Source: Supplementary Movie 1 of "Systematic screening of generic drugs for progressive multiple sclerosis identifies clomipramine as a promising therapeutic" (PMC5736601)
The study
The authors test generic, orally available drugs on cultured human neurons exposed to iron, and on other processes thought to matter in progressive multiple sclerosis, such as oxidative stress and immune cell activity.

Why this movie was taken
It follows over time neurons challenged with 50 µM iron sulfate (FeSO4), with or without one of two drugs, indapamide or desipramine, added 1 h before the iron. The cells are primary neurons from human fetal brain, in neuron-enriched cultures. Nuclei are stained with Hoechst, which enters live cells (shown in cyan). Propidium iodide (red) enters only cells whose plasma membrane is compromised. Conditions appear to play one after another, each named by a label in the frame: the first frame reads Control (untreated), the last Desipramine + FeSO4; the order in between is not certain. Images were taken with a 10× objective at baseline and every 30 min for 12 h, so the clock should restart with each condition. No scale bar is seen in the two frames checked.

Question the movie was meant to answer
How does the number of propidium iodide-positive cells change over time in each condition, and does it differ between them?

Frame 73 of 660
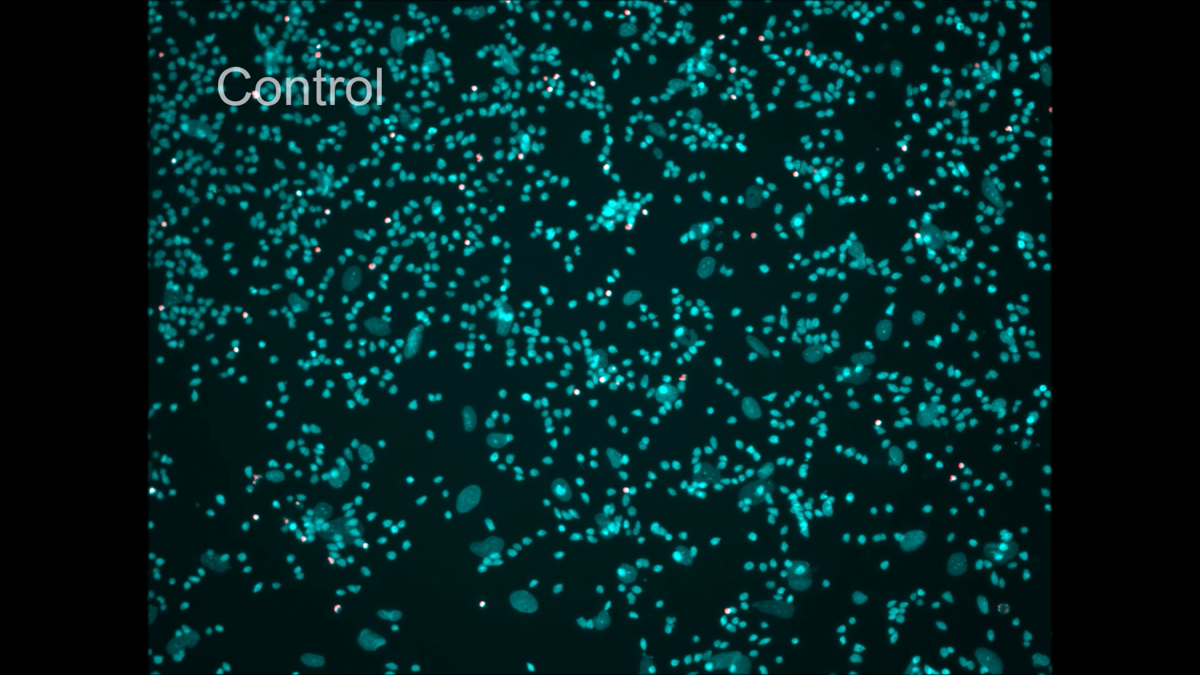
This is a neuron-enriched culture from human fetal brain, in which a healthy neuron keeps its plasma membrane sealed, stores iron safely in ferritin and uses glutathione-dependent enzymes to repair oxidised lipids. Ferrous iron can overwhelm those defences: in other work it reacts with peroxides to form hydroxyl radicals, which drive lipid peroxidation until the membrane fails. Propidium iodide can then reach the DNA, so it reports the end of the death process, not its start or its route. The experiment asks whether indapamide or desipramine, given before iron, delays or prevents that failure.

These untreated neurons set the baseline, and most have intact membranes: well over a thousand small, compact nuclei carry Hoechst alone, singly, in short chains and in clumps. The sparser, larger oval nuclei with fainter Hoechst are probably astrocytes or other non-neuronal cells, their DNA spread through a bigger nucleus.

A few dozen cells, only a few percent, have already admitted propidium iodide. Their nuclei are mostly small and condensed, some apparently fragmented, as in dying cells, and they lie scattered among intact neighbours. That suggests sporadic loss, probably from dissociation and culture stress. One frame cannot show whether the number is rising, so later counts must be judged against this background.

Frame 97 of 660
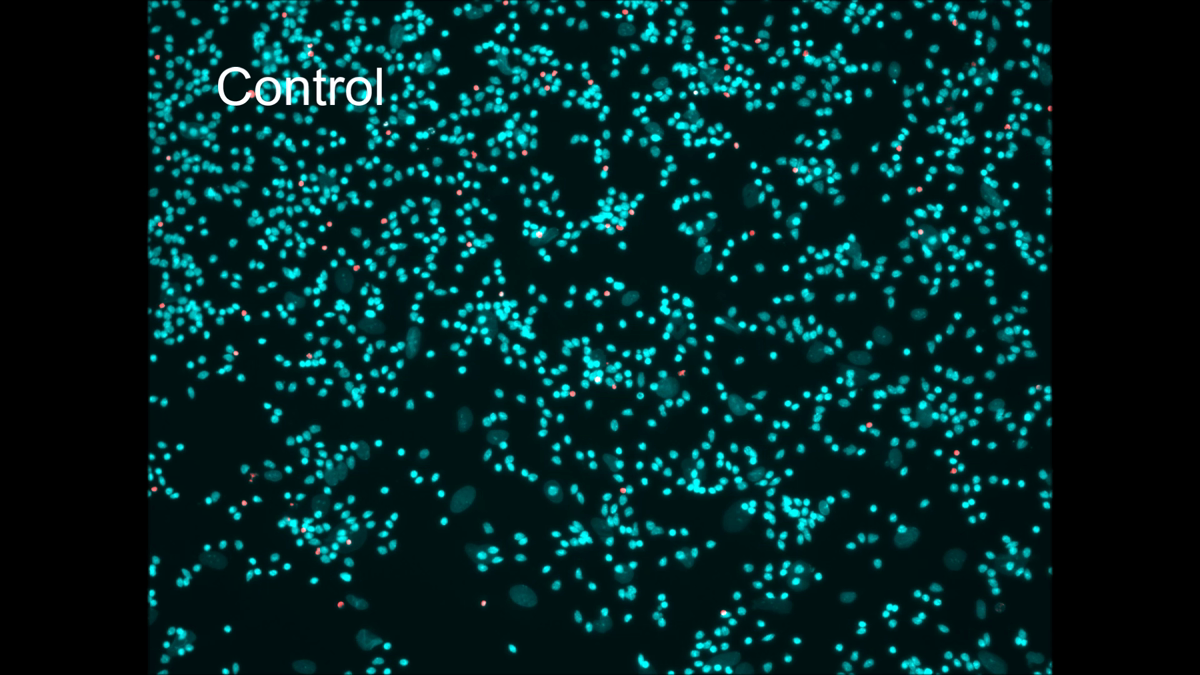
Untreated neurons keep their membranes sealed over this interval, about 1 to 3 h into imaging. Most propidium iodide-positive nuclei are the ones already positive at the start, including the fragmented one near the centre, and only a handful of neurons seem to have joined them, so the positive share stays just under 5%. Death without iron therefore looks slow and scattered, with no spread from dead cells to neighbours. Many of these dead nuclei now show propidium iodide more strongly relative to Hoechst, perhaps because it keeps entering and displaces or quenches Hoechst on the DNA, or because the display is rescaled.

Hoechst brightens across the small neuronal nuclei, probably because the dye is still loading into live cells, although a changed display setting could contribute. General chromatin condensation is less likely, since these nuclei do not shrink as they brighten.

The intact cells also move: nuclei shift by about their own width, and the central clump loosens and changes shape. Neuronal cell bodies are probably being repositioned by their own motility or by pulling neurites, which are not stained here.

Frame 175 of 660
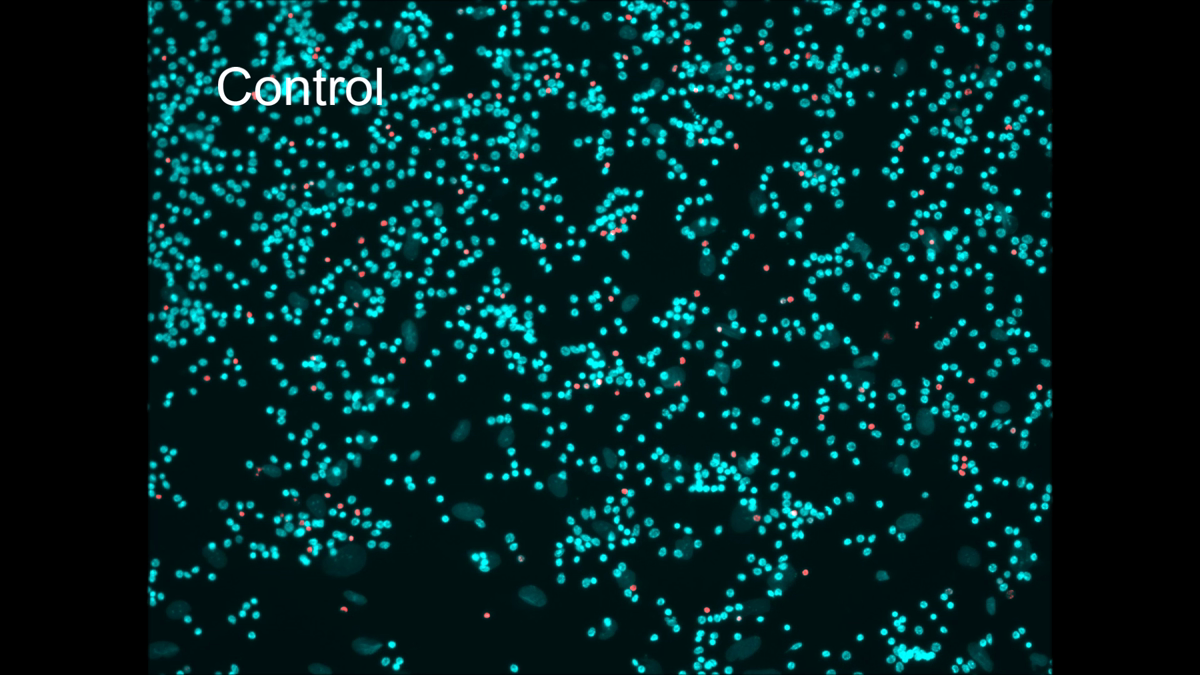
Untreated neurons are losing membrane integrity faster than before: the propidium iodide-positive count nearly doubles between 3 and 9.5 h, from under 5% to about 9% of cells, with most of the new cells appearing after about 7.5 h. They remain a small minority, scattered among intact neighbours. The newly positive nuclei are small, and none of the large pale nuclei clearly admits the dye, so the loss seems to be mainly neuronal. Background death therefore rises even without added iron, and a drug effect must be judged against that rise.

The surviving neurons change too, and well before these deaths. Between about 4 and 6.5 h, oval or elongated nuclei become round, Hoechst gathers in patches or at the rim, and neuronal movement falls by more than half, while large nuclei still shift. Neurons have probably lost the cytoskeletal tension that stretched and moved their nuclei, perhaps under stress from Hoechst and repeated illumination, although a focus shift could explain some of the texture. No iron was added here, so iron is not needed for this change.

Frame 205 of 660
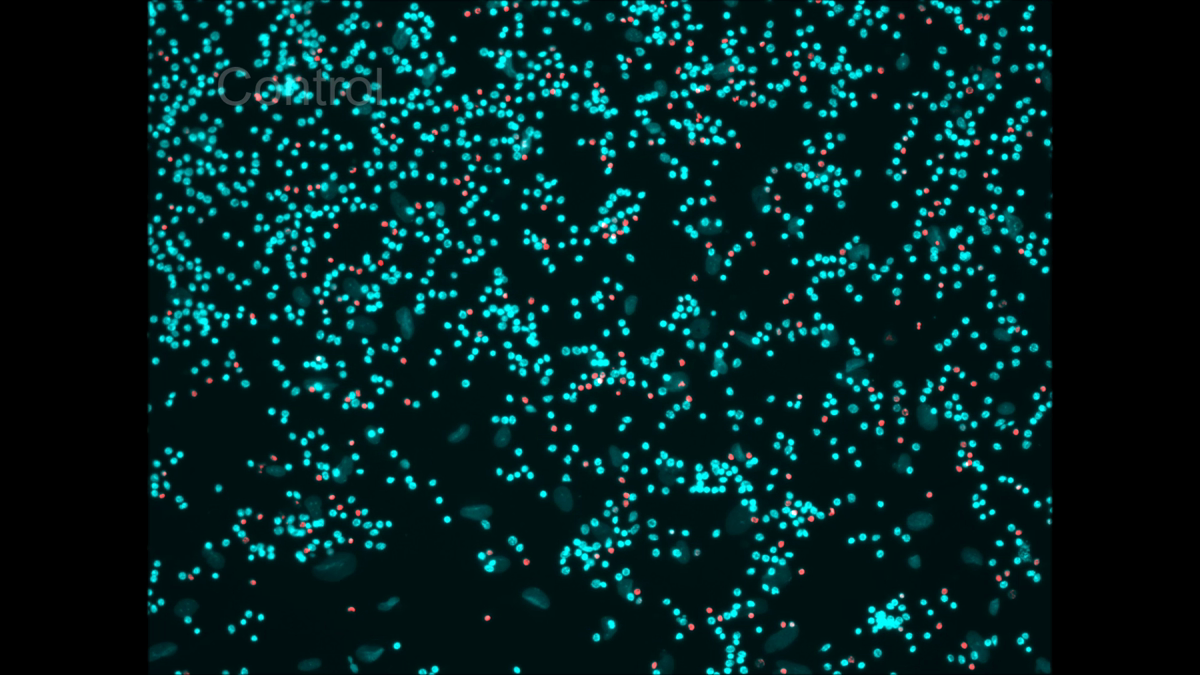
Membrane failure in untreated neurons continues at a faster, fairly steady pace: the propidium iodide-positive count roughly doubles between 9.5 and 12 h, from about 9% to 18% of cells, with additions at every half hour. Small nuclei account for the clear losses, while the large pale nuclei still exclude the dye and keep shifting. New deaths are scattered across the culture, with a few neighbouring groups but no advancing front, so many neurons are probably reaching their limit independently under a shared stress, such as phototoxicity, dye exposure or imperfect medium conditions.

Some neurons show the order of events. Their nuclei first become small and intensely Hoechst-bright, then carry both dyes, then mainly propidium iodide. In these cells chromatin condensation precedes membrane rupture, as in apoptosis ending in secondary necrosis, although other death routes also shrink nuclei. Many intact neurons now look smaller and more evenly bright too, so some may already be committed to die.

Most neurons remain sealed as the control sequence closes, but nearly one in five has ruptured, a substantial background with which iron-treated cultures must be compared at matched times.

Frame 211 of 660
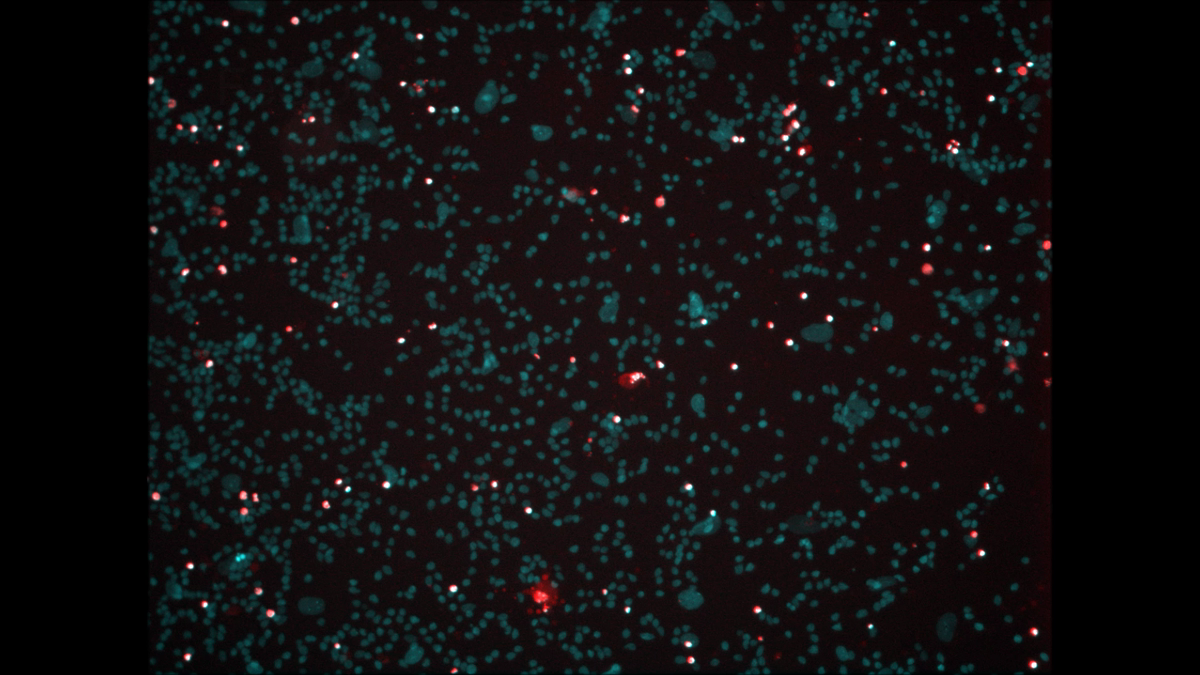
A different culture has replaced the control, so the apparent fall in propidium iodide-positive cells is not recovery: ruptured neurons do not reseal and return to health. The control did not change before the switch, confirming that its sequence had ended. The new condition's label is not yet readable.

These neurons are at their own baseline. Most of the more than one thousand nuclei exclude propidium iodide, and they are oval with faint Hoechst, much like the control at its start. That shared pattern supports gradual dye loading and later nuclear rounding during imaging.

Roughly 110 to 130 cells or large fragments have already admitted propidium iodide, about 8% of the culture, against under 5% in the control at its start. Most have small nuclei intensely stained by both dyes, consistent with condensed chromatin. One larger dead cell carries propidium iodide beyond its nucleus, probably bound to RNA, and another site resembles a disintegrating cell or debris cluster. If iron was only just added, these deaths probably predate it, so any iron effect must be measured as a rise above this higher starting count.

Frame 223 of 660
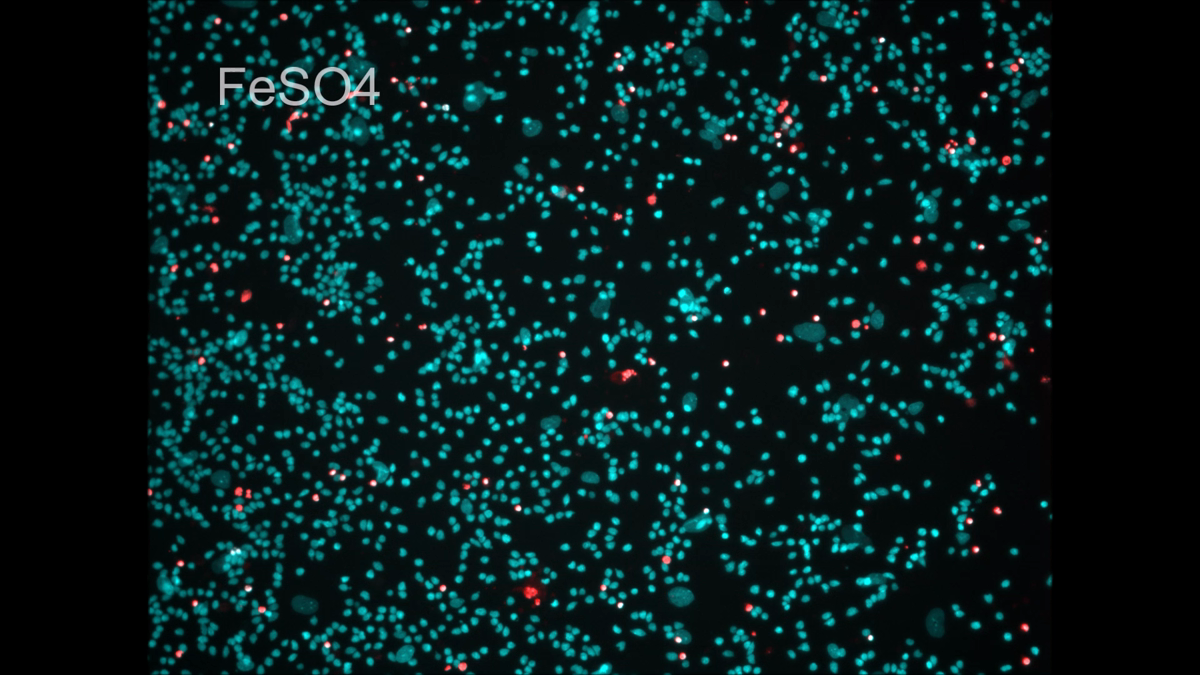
These neurons are receiving iron alone, as the label now shows, yet nearly all still keep their membranes sealed at what is probably the third time point, about an hour in. Most propidium iodide-positive nuclei are the baseline dead ones, joined by only a handful of scattered new cells, much like the early control. Any iron injury is therefore not yet visible as membrane rupture. That delay would fit ferritin and glutathione still buffering the iron, or lipid peroxidation building up unseen, but neither is measured here.

Hoechst brightens abruptly across sealed nuclei that remain mostly oval, again probably through dye loading, perhaps with a display change, rather than chromatin condensation. Already dead nuclei again shift from carrying both dyes toward mainly propidium iodide. As in the control, these changes need not involve iron.

The disintegrating cluster loses much of its propidium iodide-positive halo, probably as loose fragments drift away, so shed debris should not be counted as dying cells.

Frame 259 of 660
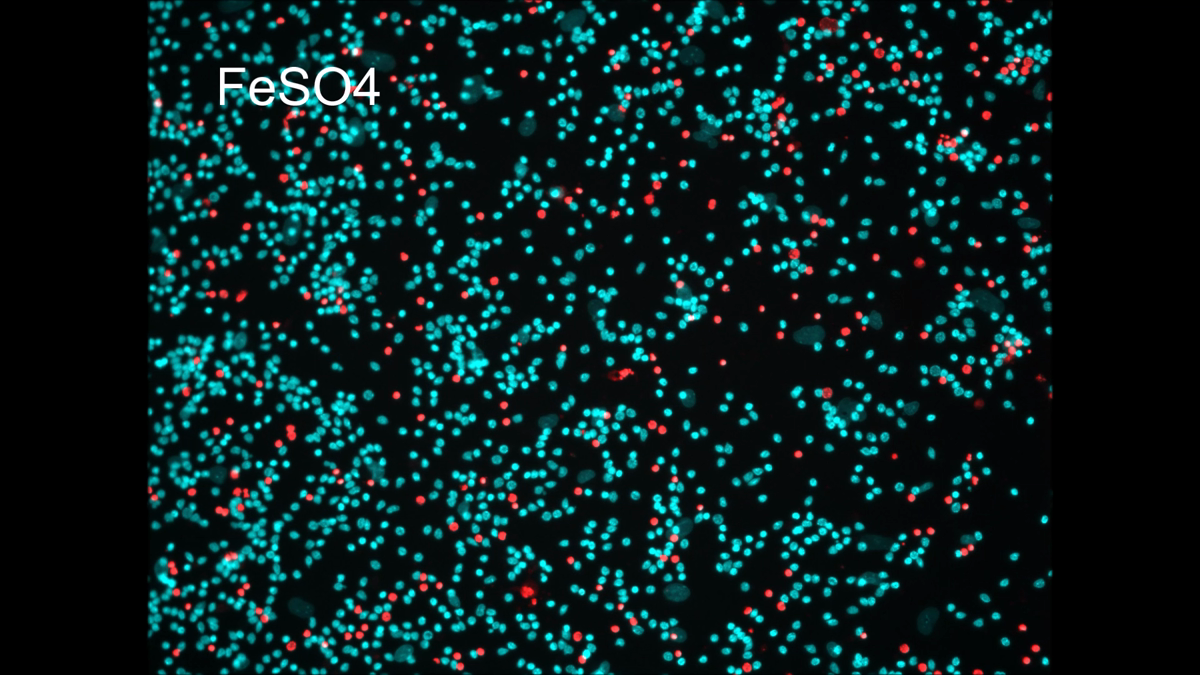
Iron-exposed neurons are now losing membrane integrity steadily: the propidium iodide-positive count stays flat to about 1.5 h, then climbs at every half hour and has more than doubled by 4 h, from under 8% to about 17% of cells. The control held at about 5% over the same hours, so the rise comes much earlier than the control's late losses. It supports iron toxicity after a short delay, probably as lipid peroxidation overtakes antioxidant repair, although oxidation is not measured here.

Ruptured neurons are scattered, with some local groups but no advancing front, consistent with iron reaching all cells and many failing at their own threshold. Many newly positive nuclei are about as large as intact neuronal nuclei, and some switch without a visible bright, shrunken stage. This fits necrotic or ferroptosis-like rupture, but half-hour sampling could miss brief condensation.

Most neurons remain sealed. Their nuclei are beginning to round up and their movement is slowing, but only about as much as in the control at the same hour, so this probably reflects shared culture or imaging stress rather than iron. Most large, probably non-neuronal nuclei still exclude propidium iodide, though at least one very large pale nucleus admits it at about 3.5 h.

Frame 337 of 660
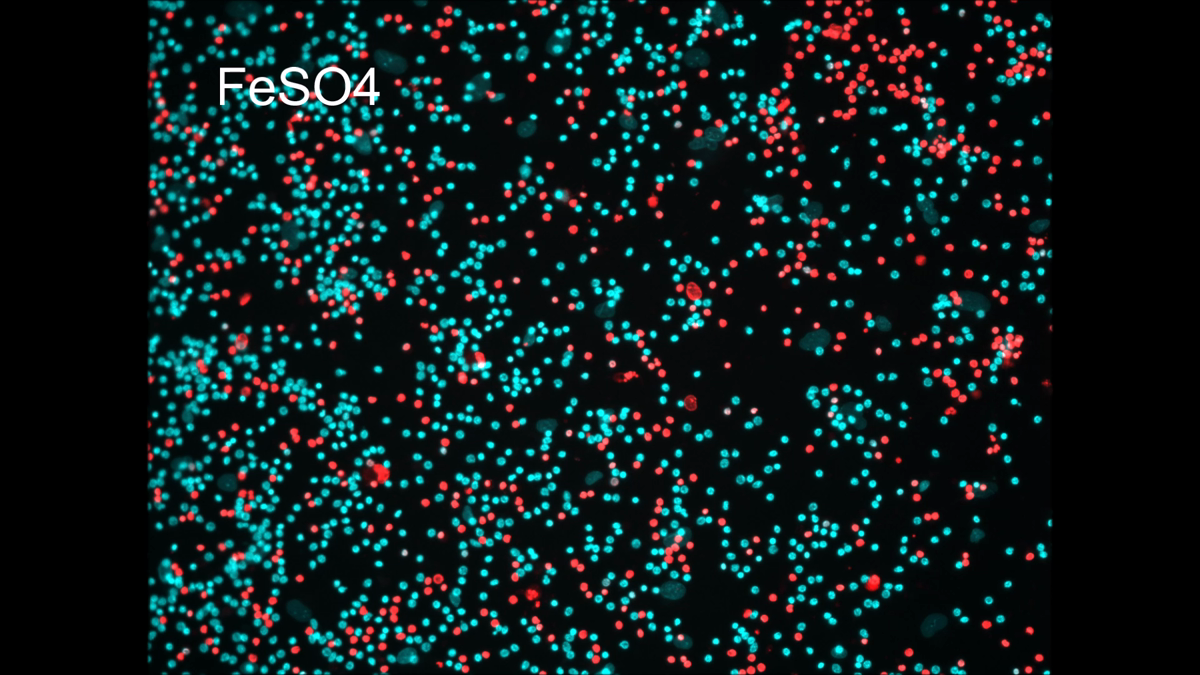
Iron-exposed neurons keep losing membrane integrity, and by 10.5 h about 36% of cells admit propidium iodide, roughly double the share at 4 h. The control had reached only about 13% by then, so iron's loss begins earlier and goes further.

Ruptures are no longer only scattered. One neuron-dense patch fills in cell by cell, from about a quarter positive to about half by 6 h, two thirds by 8 h and nine tenths by the end, while similarly dense areas stay largely sealed until later, so density alone does not explain it. Within the patch, a large nucleus that ruptured at 3.5 h is followed at 5 h by three touching neurons that all admit the dye within one half hour, although other adjoining neurons stay sealed. In other cells ferroptosis can pass through close membrane contacts (PMC11947162). Local spread would fit, but shared local stress is equally plausible.

From about 9 h losses speed up, as they do in the control, and increasingly involve small, bright nuclei carrying both dyes. Condensation-linked background death, perhaps from imaging stress, probably now adds to iron injury. A few large nuclei also rupture, one of them abruptly at about 5.5 h before shrinking; most still exclude the dye, so probable non-neuronal cells are more resistant but not immune.

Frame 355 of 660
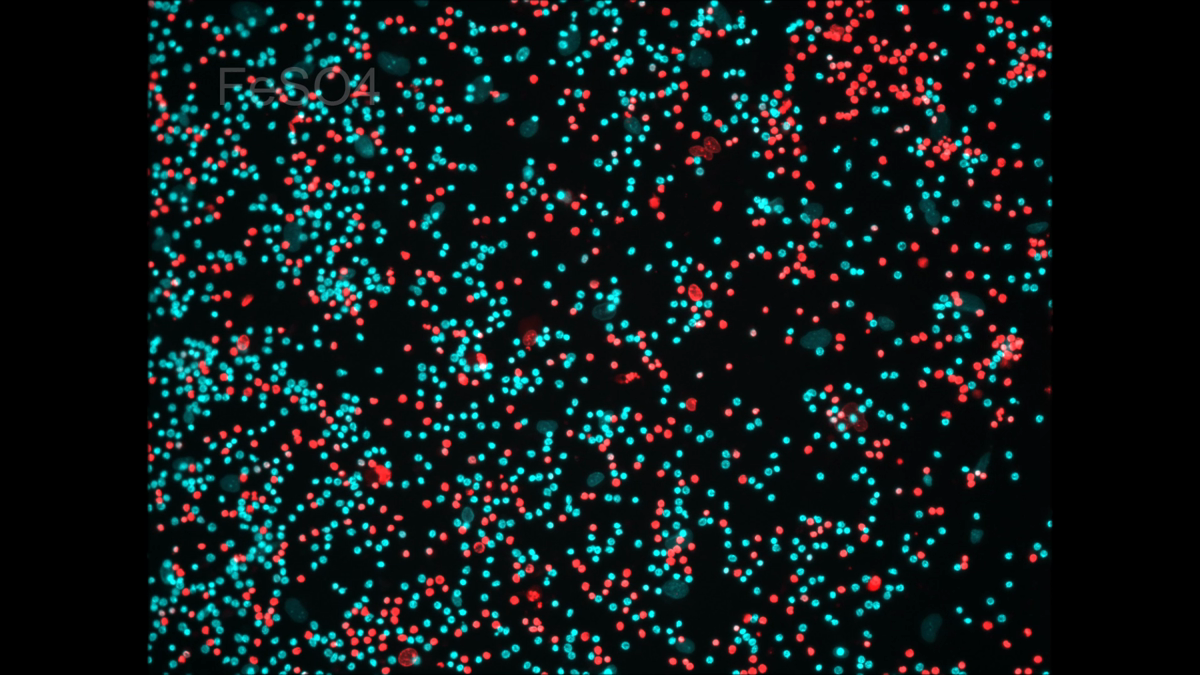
Iron injury is now reaching more of the large, probably non-neuronal cells: at least four of their nuclei admit propidium iodide over the last hour and a half of the 12 h series. They rupture one after another at separate sites, so no wave is passing between them. Each was pale and sealed beforehand and stays broad and speckled as the dye enters, which fits necrotic membrane failure better than prior condensation. A dim propidium iodide haze beside one nucleus suggests dye binding cytoplasmic RNA.

The control's large nuclei stayed sealed to the end, so iron is the likelier cause than imaging stress. Their resistance now looks partly like delay; in other work, astrocytes hold strong glutathione and iron-storage defences, which could eventually be exhausted.

Neurons rupture faster than before, roughly 100 an hour against about 40 an hour between 4 and 9 h, and mostly scattered, while the nearly wholly dead patch does not clearly expand. The control also sped up late, so part of this is probably shared background. About 45% of cells are positive as the iron-alone sequence closes, against 18% in the control. Just over half still exclude the dye, and many of those sealed nuclei are small and bright, so some may already be committed to die.

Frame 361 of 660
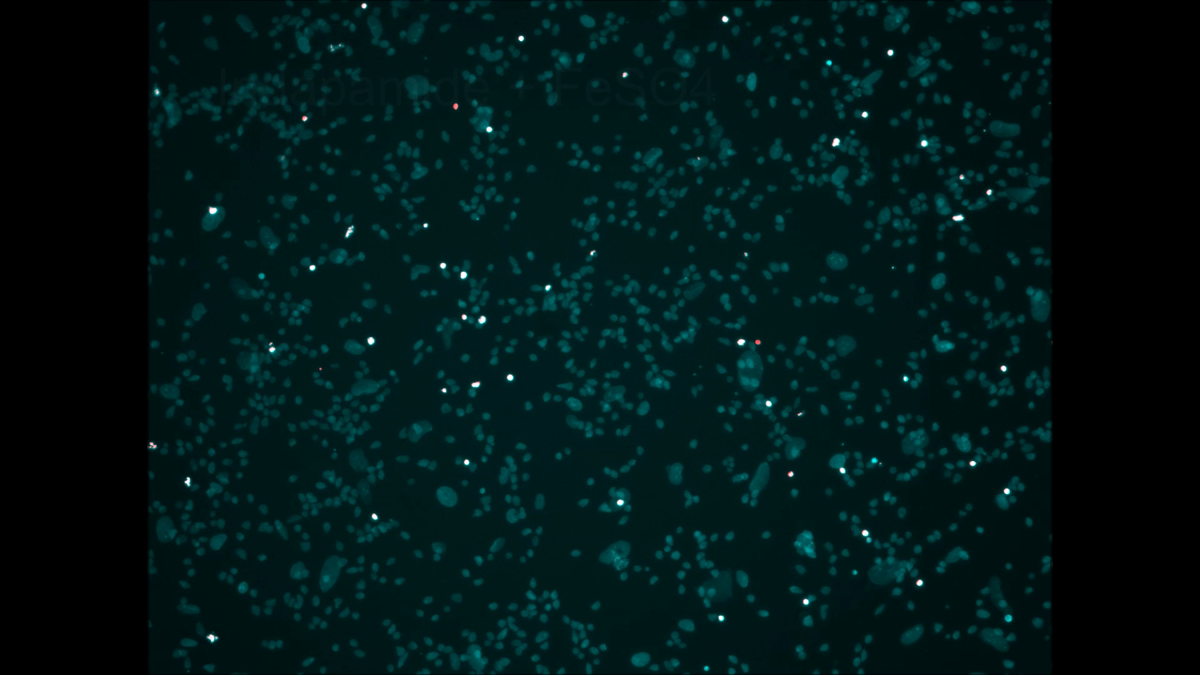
A new culture, pretreated with indapamide for an hour before iron, replaces the iron-alone neurons, whose deaths did not visibly increase before the switch. The drop in propidium iodide-positive cells is therefore a change of sample, not rescue.

These neurons are at baseline: most nuclei are sealed, oval and faint in Hoechst, as in both earlier cultures at their start. Only about 50 cells, some 4%, have lost membrane integrity, mostly with small, condensed nuclei carrying both dyes, some apparently fragmented. A few equally compact, bright nuclei still exclude propidium iodide, consistent with condensation before rupture.

This starting share is about half that of iron alone, 8%, but close to the control's. Indapamide might have lowered background death, but field variation is as likely, so protection must be judged by the rise as a fraction of cells. In other work indapamide scavenges hydroxyl radicals, which could slow iron-driven lipid peroxidation. Large, probably non-neuronal nuclei also look more numerous here; such cells might buffer iron, complicating the comparison.

